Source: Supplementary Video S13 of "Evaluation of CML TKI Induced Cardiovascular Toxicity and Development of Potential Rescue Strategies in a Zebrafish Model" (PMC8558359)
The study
The authors treat zebrafish embryos with tyrosine kinase inhibitors used or developed for chronic myeloid leukaemia, examine body shape, blood vessels and circulation, and test whether adding other drugs, including common anti-hypertensives, changes the outcome.

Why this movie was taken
It is one of a set of live videos of embryos given ponatinib together with one anti-hypertensive drug. The label printed in the frames reads ponatinib (3 µM) + amlodipine (30 µM); amlodipine is a calcium channel blocker. Both drugs were added at 2 days post fertilization and embryos were examined at 4 days. The line used in the study is Tg(kdrl:EGFP), but this view looks like ordinary transmitted light in natural colour, with no fluorescent marker visible. Single panel, live, on a stereo zoom microscope; no structures are labelled. Frame interval, playback speed and scale are not given, and no clock or scale bar is visible.

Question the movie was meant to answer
What is the state of blood circulation in an embryo treated with both drugs?

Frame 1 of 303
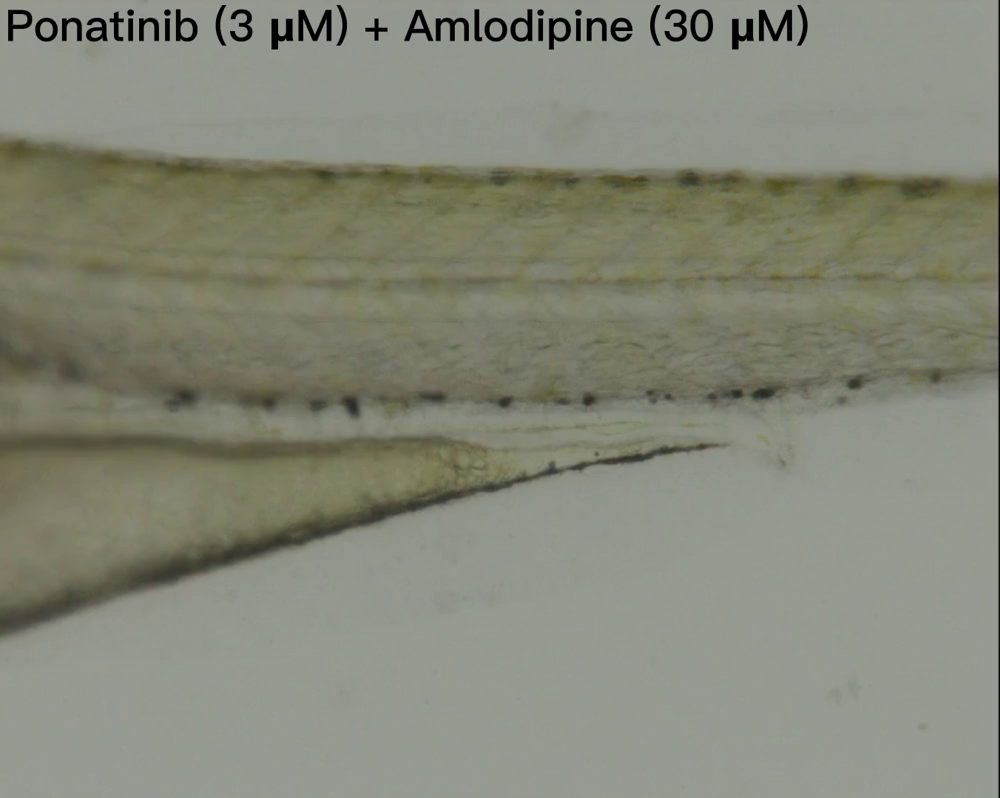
This is the trunk of a living zebrafish embryo in side view, back uppermost and head out of view beyond the thicker, yolk-bearing end. Chevron-shaped muscle blocks flank the notochord, pigment cells line the back and belly, and the gut runs above the tapering yolk toward the vent. In a healthy 4-day embryo, the heart drives red cells tailward through the dorsal aorta, just beneath the notochord; they return through the cardinal vein below it, with intersegmental vessels linking the two between muscle blocks.

The movie asks whether that loop still runs under both drugs. Ponatinib inhibits BCR-ABL but also VEGF receptors and other kinases that support vessels and heart. Amlodipine blocks L-type calcium channels, relaxing arterial muscle; because zebrafish heart muscle also needs these channels to contract, a high dose could weaken the pump itself.

The trunk tissue appears intact, with muscle striations still visible and no obvious opacity. A substantial yolk wedge remains, which could reflect slowed yolk use or swelling, though the frame cannot separate these. I see no distinct column of red cells along the aorta or vein, but flow can be judged only from cell movement in later frames, and the heart is not in view.

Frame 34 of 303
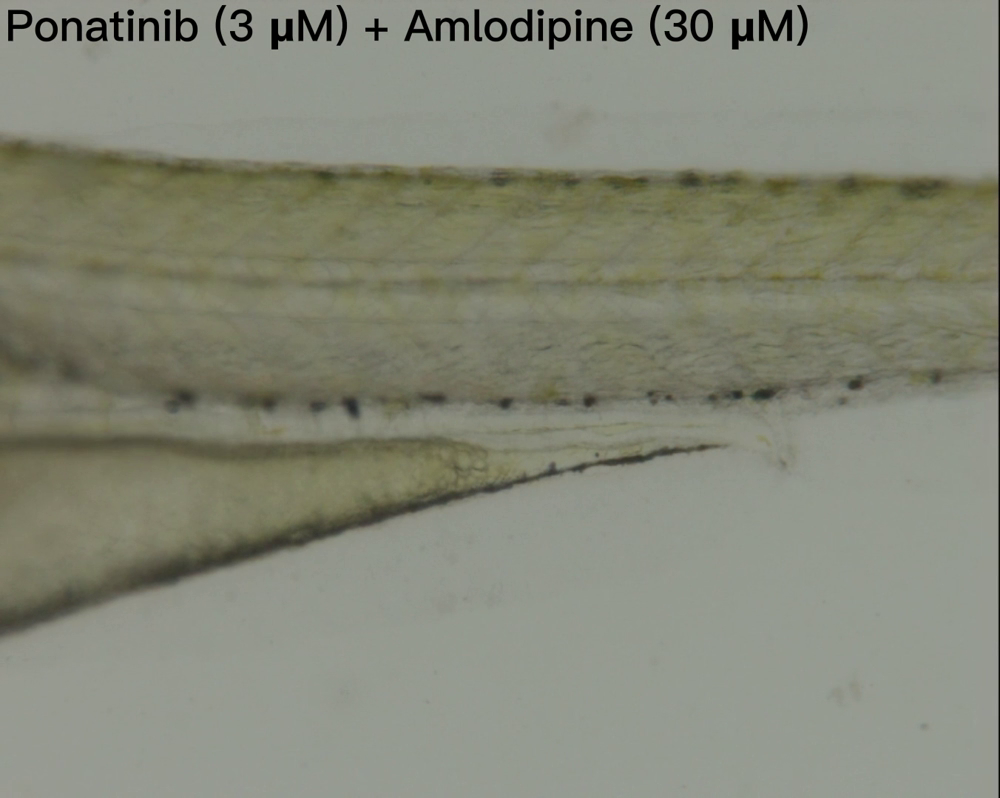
Blood is not visibly moving through the trunk over this interval. Beneath the notochord, where the aorta and cardinal vein run, no red cells appear to change place and no vessel wall pulses; the muscle, gut and yolk also hold their positions, so the embryo neither twitches nor shows gut contractions. The slightly stronger yellowish patches by the ventral pigment cells stay put and are probably image compression, not arriving blood.

This fits stalled or very weak circulation. One guess is a failing pump, since both ponatinib and high-dose amlodipine can depress the heart; vessels narrowed or lost through VEGF-receptor inhibition, or too few red cells, would look similar here. Still muscle does not mean the embryo is dead, because resting or anaesthetised embryos also lie still. The vessels are poorly resolved, so slow or sparse flow cannot yet be excluded.

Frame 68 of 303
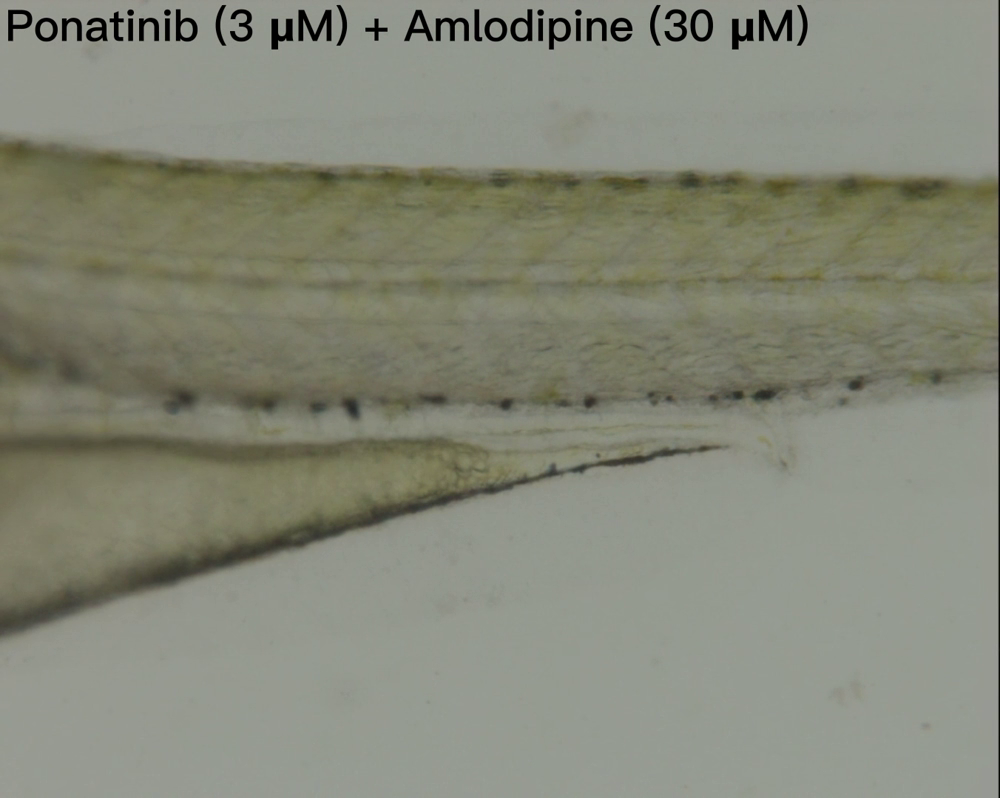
The trunk circulation still shows no sign of flow. The tissue between the notochord and the ventral pigment row, where the aorta and cardinal vein lie, keeps the same fine texture throughout, whereas a stream of red cells would keep reshuffling it. In the study's companion recording of a vehicle-treated embryo, that reshuffling marks both vessels plainly at the same image size, so ordinary flow should have been seen here. The lack of any tug on the gut or pigment cells says little, because the vehicle embryo's trunk shows no clear pulse either.

A second quiet stretch makes a brief pause between beats a less likely explanation, though without a time scale I cannot say how long the stillness lasts. It favours sustained arrest or flow too weak to resolve. No dark, packed column of red cells stands out along the vein either, so the trunk vessels may hold few cells; stalled blood might instead have pooled nearer the heart or yolk, outside this view. The muscle and yolk margins remain sharp, with no visible tissue breakdown accompanying the lack of flow.

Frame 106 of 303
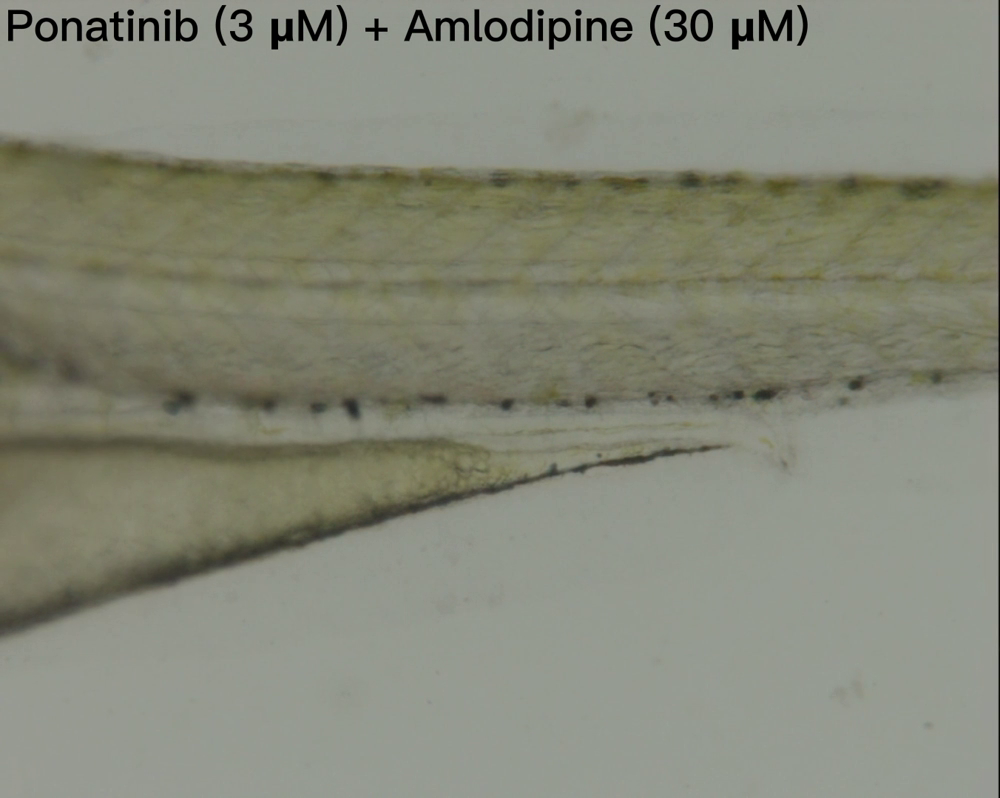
The trunk circulation remains without visible flow: no red cells shift along the aorta or vein. This extends the earlier stillness but cannot separate a stopped heart from beats too weak to move blood this far, or from blocked or emptied vessels. Much of the texture below the notochord is ventral muscle lying over the vessels. That muscle does not hide brisk flow in the vehicle-treated companion embryo, but the superficial fibres are the sharper layer here, so deep, faint flow would be harder to see.

The gut is no longer quite still. Toward the head, the boundary where it rests on the yolk has begun to sag locally, by roughly 1% of the trunk's depth beyond the slow settling of the whole body. This could be the start of a gut contraction or a slow shift of the yolk surface.

The muscle blocks keep their outlines and show no spreading opacity despite the apparent lack of perfusion. That is plausible because in other work zebrafish embryos survive several days without circulation (PMC7554775), small enough to get much of their oxygen by diffusion. Intact trunk tissue therefore does not argue against circulatory failure here.

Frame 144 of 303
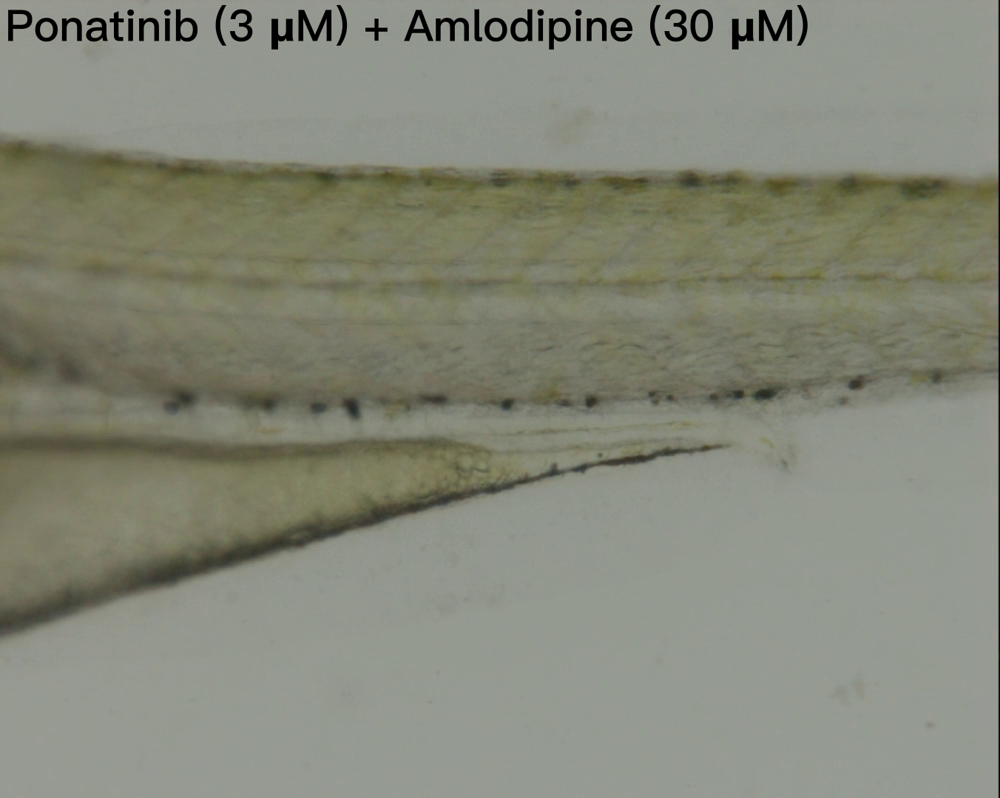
The trunk circulation shows no recovery: no red cells travel beneath the notochord. Nearly halfway through the recording, this again favours sustained arrest, or flow too sparse to resolve, over a brief pause.

The gut, by contrast, is slowly moving. Toward the head, the boundary between gut and yolk keeps sagging, now by about 2% of the trunk's depth relative to the muscle above, and the raised part of that boundary has crept headward. The gut's thin walls toward the vent hold their shape. A local, gradual reshaping that the neighbouring trunk does not share is probably a slow gut contraction or relaxation, although a change in the yolk's own surface could look alike. In other work, 4-day larvae make regular gut movements about 1.4 times a minute, and calcium waves linked to stronger gut contractions can run either way along the gut (PMC8821699), so a slow displacement is plausible at this age. Amlodipine could weaken such movement, because gut smooth muscle relies on L-type calcium channels, but it has evidently not frozen this region.

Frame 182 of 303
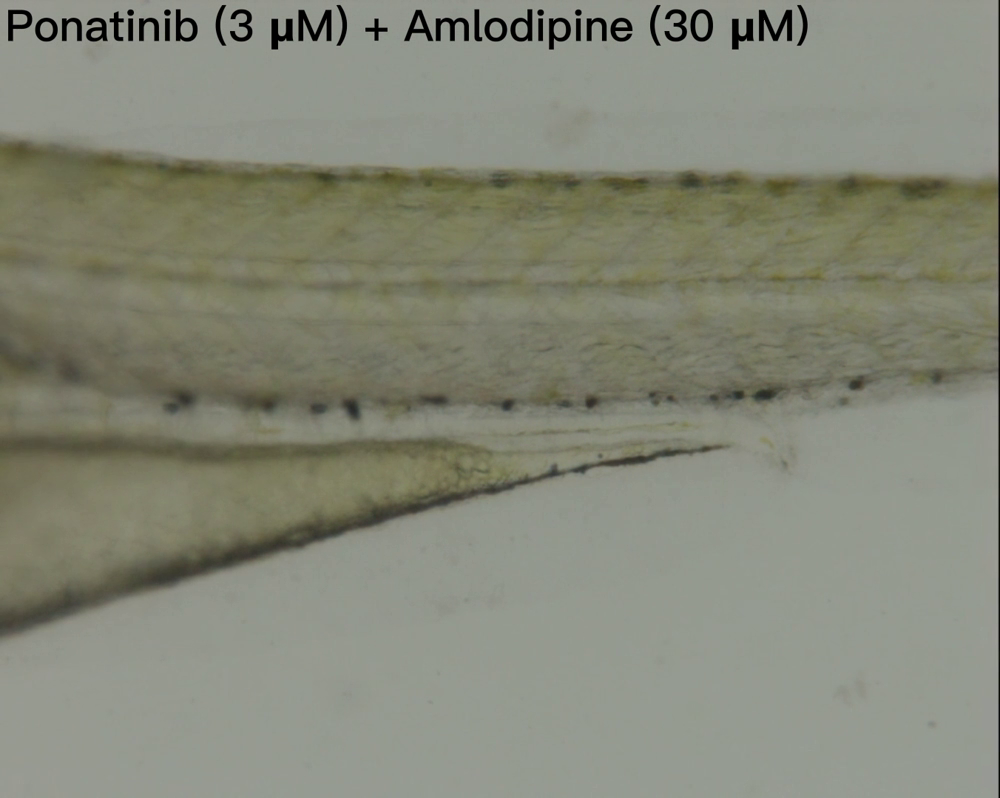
The trunk circulation has not visibly changed: no red cells move along the aorta or vein beneath the notochord. Well past the midpoint of the recording, this continues to fit sustained arrest or flow too faint to resolve, without showing whether the heart, the vessels or the red-cell supply is at fault. The intersegmental vessels cannot be told from the oblique boundaries between muscle blocks, so their flow cannot be judged.

The gut continues its slow movement while the blood stays still. The sag where it meets the yolk has deepened and its lowest point has begun shifting headward, while the pigment cells and muscle just above only drift gently with the whole body. The two systems can part company because gut smooth muscle makes its own movements and does not need blood flow from moment to moment. The movement suggests that this embryo still has living, contractile tissue, though a passive shift of soft yolk is not excluded.

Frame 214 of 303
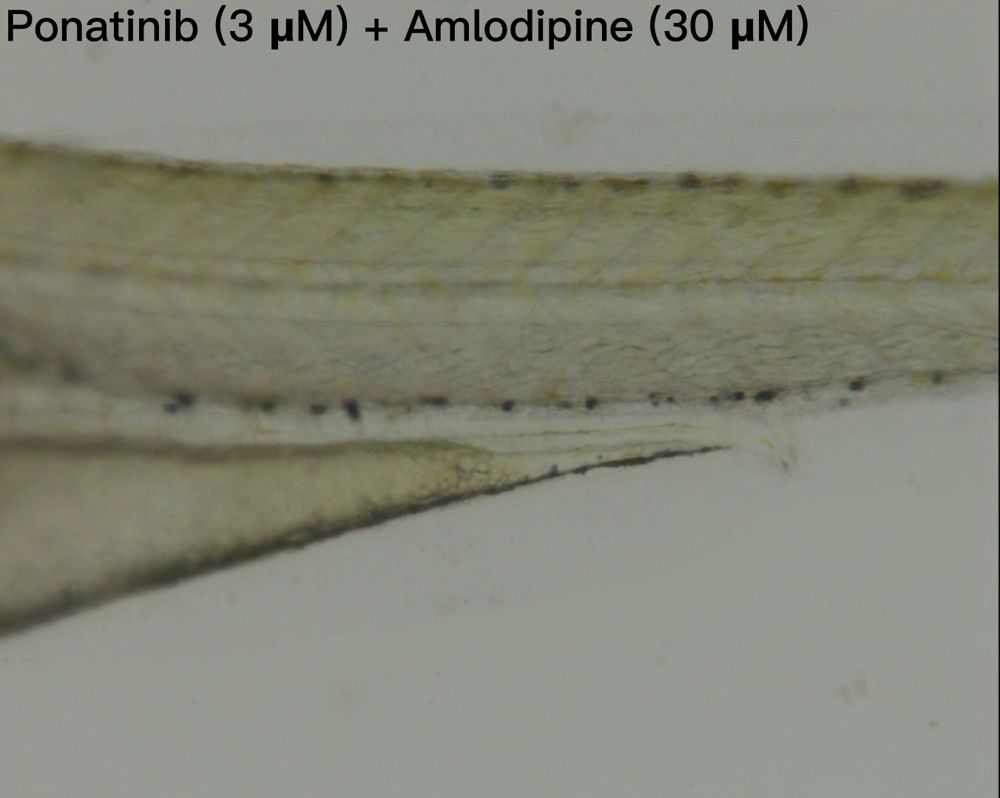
The trunk circulation again shows no flow: no red cells travel beneath the notochord. With about two thirds of the recording now quiet, occasional bursts of strong flow become less likely, though plasma moving without red cells could still go unseen. The pigment cells beside the vein show no repeating pulse, but neither do they in the vehicle-treated embryo, so this does not tell us whether the heart beats.

The gut's slow reshaping goes on: the low point of the gut-yolk boundary has shifted headward by more than a tenth of the trunk's depth since the start, in one gradual sweep rather than a rhythm.

The stopped blood also does not assign blame to either drug. Ponatinib may already have impaired the heart or vessels, with amlodipine failing to protect them, or amlodipine may have weakened the heartbeat further. In the study's companion recording of an embryo given ponatinib alone, trunk blood is also not visibly moving, so ponatinib could suffice. An amlodipine-only embryo and a view of the heart would be needed to find any added harm.

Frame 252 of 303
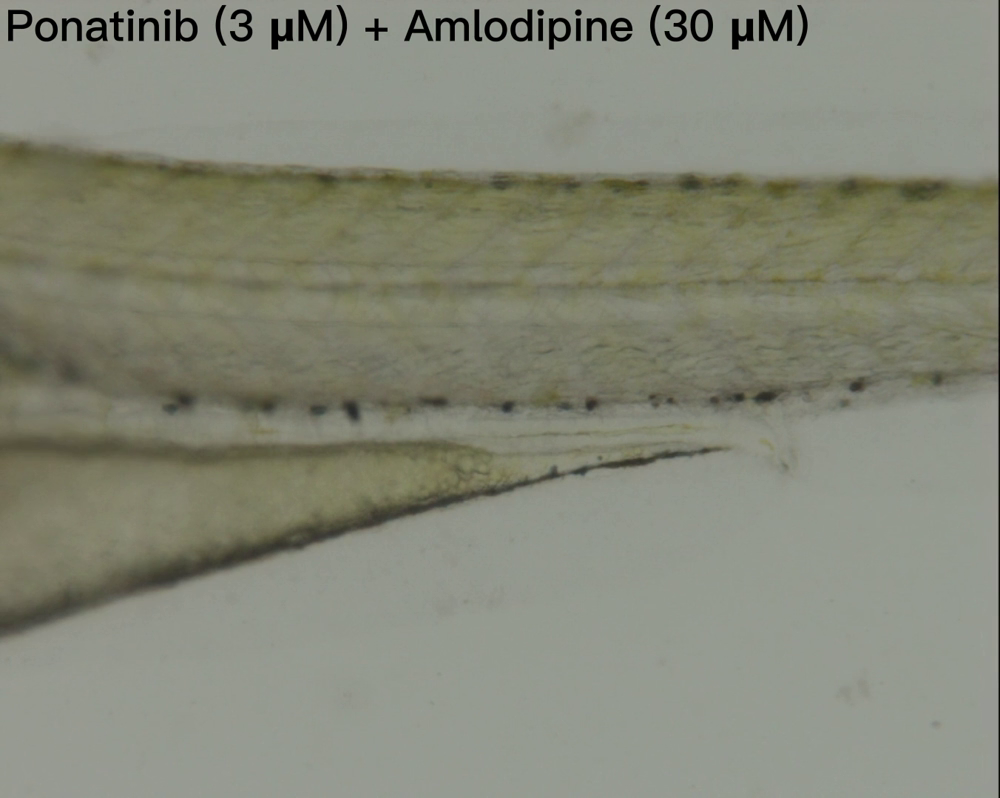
The trunk circulation still shows no flow. No red cells advance beneath the notochord, so the earlier reading of sustained arrest, or flow too weak to resolve, stands. A faint reddish tinge lies just above the ventral pigment row, near the expected cardinal vein, and stays put. It is about half as strong as the red vein of the vehicle-treated companion embryo, so it may be a few stationary red cells, though pigment or the deeper, blurred position of the vein could also explain it.

The gut keeps creeping: the sag in the gut-yolk boundary now exceeds the drift of the trunk above by about 3% of the trunk's depth, and a pigment mark over the gut has started to slide toward the head.

The yolk's rear tip contains rounded globules that drift with the body but do not visibly shrink. In other work, the syncytial layer around the yolk packages its lipids into lipoproteins that the blood carries to tissues. Poor flow could therefore slow delivery and help explain the sizeable remaining yolk, but that is a guess: general drug toxicity or delayed development could do the same, and yolk use is far too slow to judge within this recording.

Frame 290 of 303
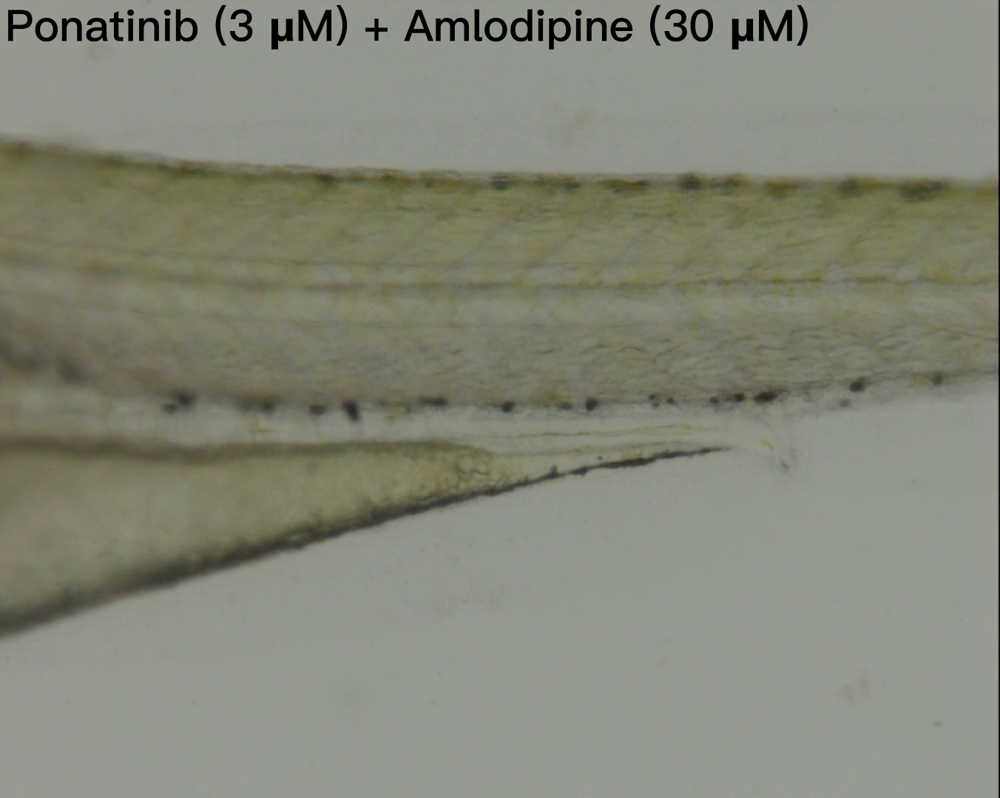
The trunk circulation nears the end as it began, with no visible flow: no red cells advance beneath the notochord.

The gut has moved further in the same stretch. The sag toward the head now exceeds the trunk's own drift by roughly 4% of its depth, the boundary just behind it has risen toward the trunk, and the pigment mark over the gut has slid headward past pigment cells that barely shift. A dip deepening at one place while its neighbour rises looks like a slow wave passing toward the head, not the embryo merely settling.

The best answer to the movie's question is that this embryo has no detectable trunk blood flow under both drugs, so amlodipine, added together with ponatinib at 2 days, has not visibly protected it. That would make sense if the heart were failing, since relaxing arteries cannot sustain flow without a working pump. In other work, ponatinib alone disturbs heart rhythm and lowers cardiac output in zebrafish larvae without visible clots (PMC9570146). The heart is out of view, however, and lost vessels or scarce red cells remain possible. This is also one embryo, so it cannot show how often the combination ends this way.

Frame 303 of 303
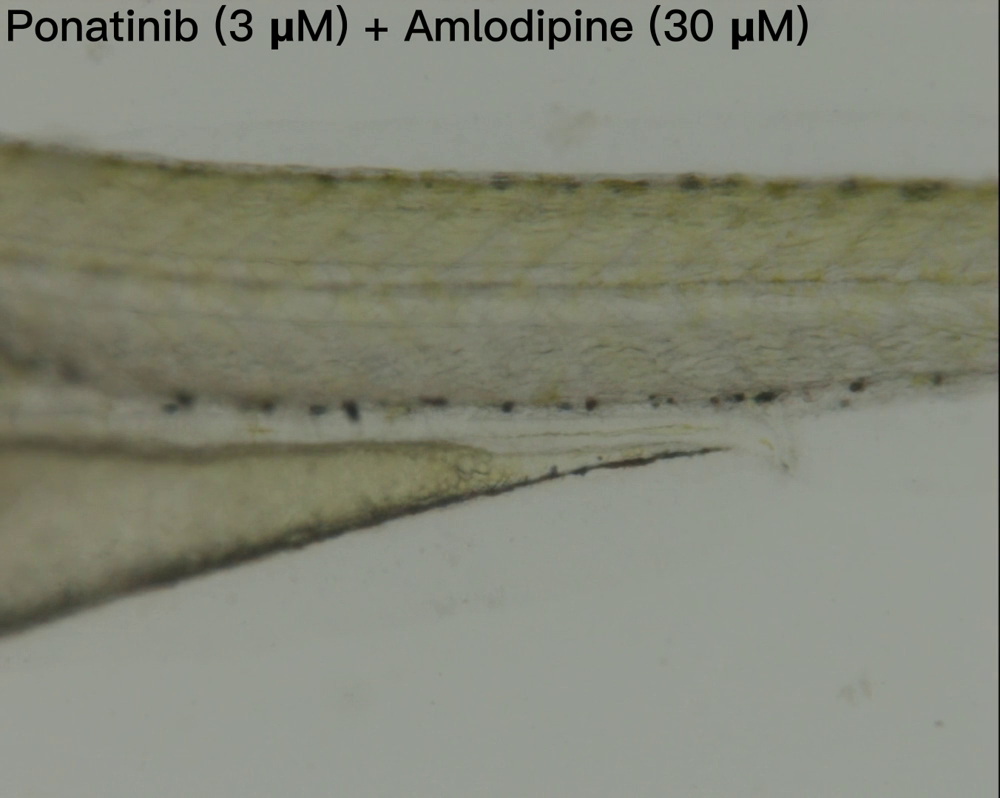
The trunk circulation stays without visible flow to the last frame: no red cells advance beneath the notochord. That supports sustained loss of effective flow for as long as this recording lasts. Stillness of the pigment cells toward the head adds little, because a beating heart does not visibly tug on this region in the flowing vehicle-treated embryo either. The gut's headward creep has not reversed, so it reads as one slow movement still incomplete when the recording stops.

In the study's companion recordings, an embryo on ponatinib alone likewise shows no visible trunk flow, while one given ponatinib with acebutolol, a beta blocker, still has red cells moving in both the aorta and the vein. Loss of flow is therefore not what every ponatinib-treated embryo shows, though single embryos cannot prove that one added drug protects and another does not.

The trunk had probably formed its main vessels and started circulating before treatment at 2 days, since zebrafish normally do so by about a day and a half. Flow was therefore more likely lost than never established, whether through heart failure or vessel damage.

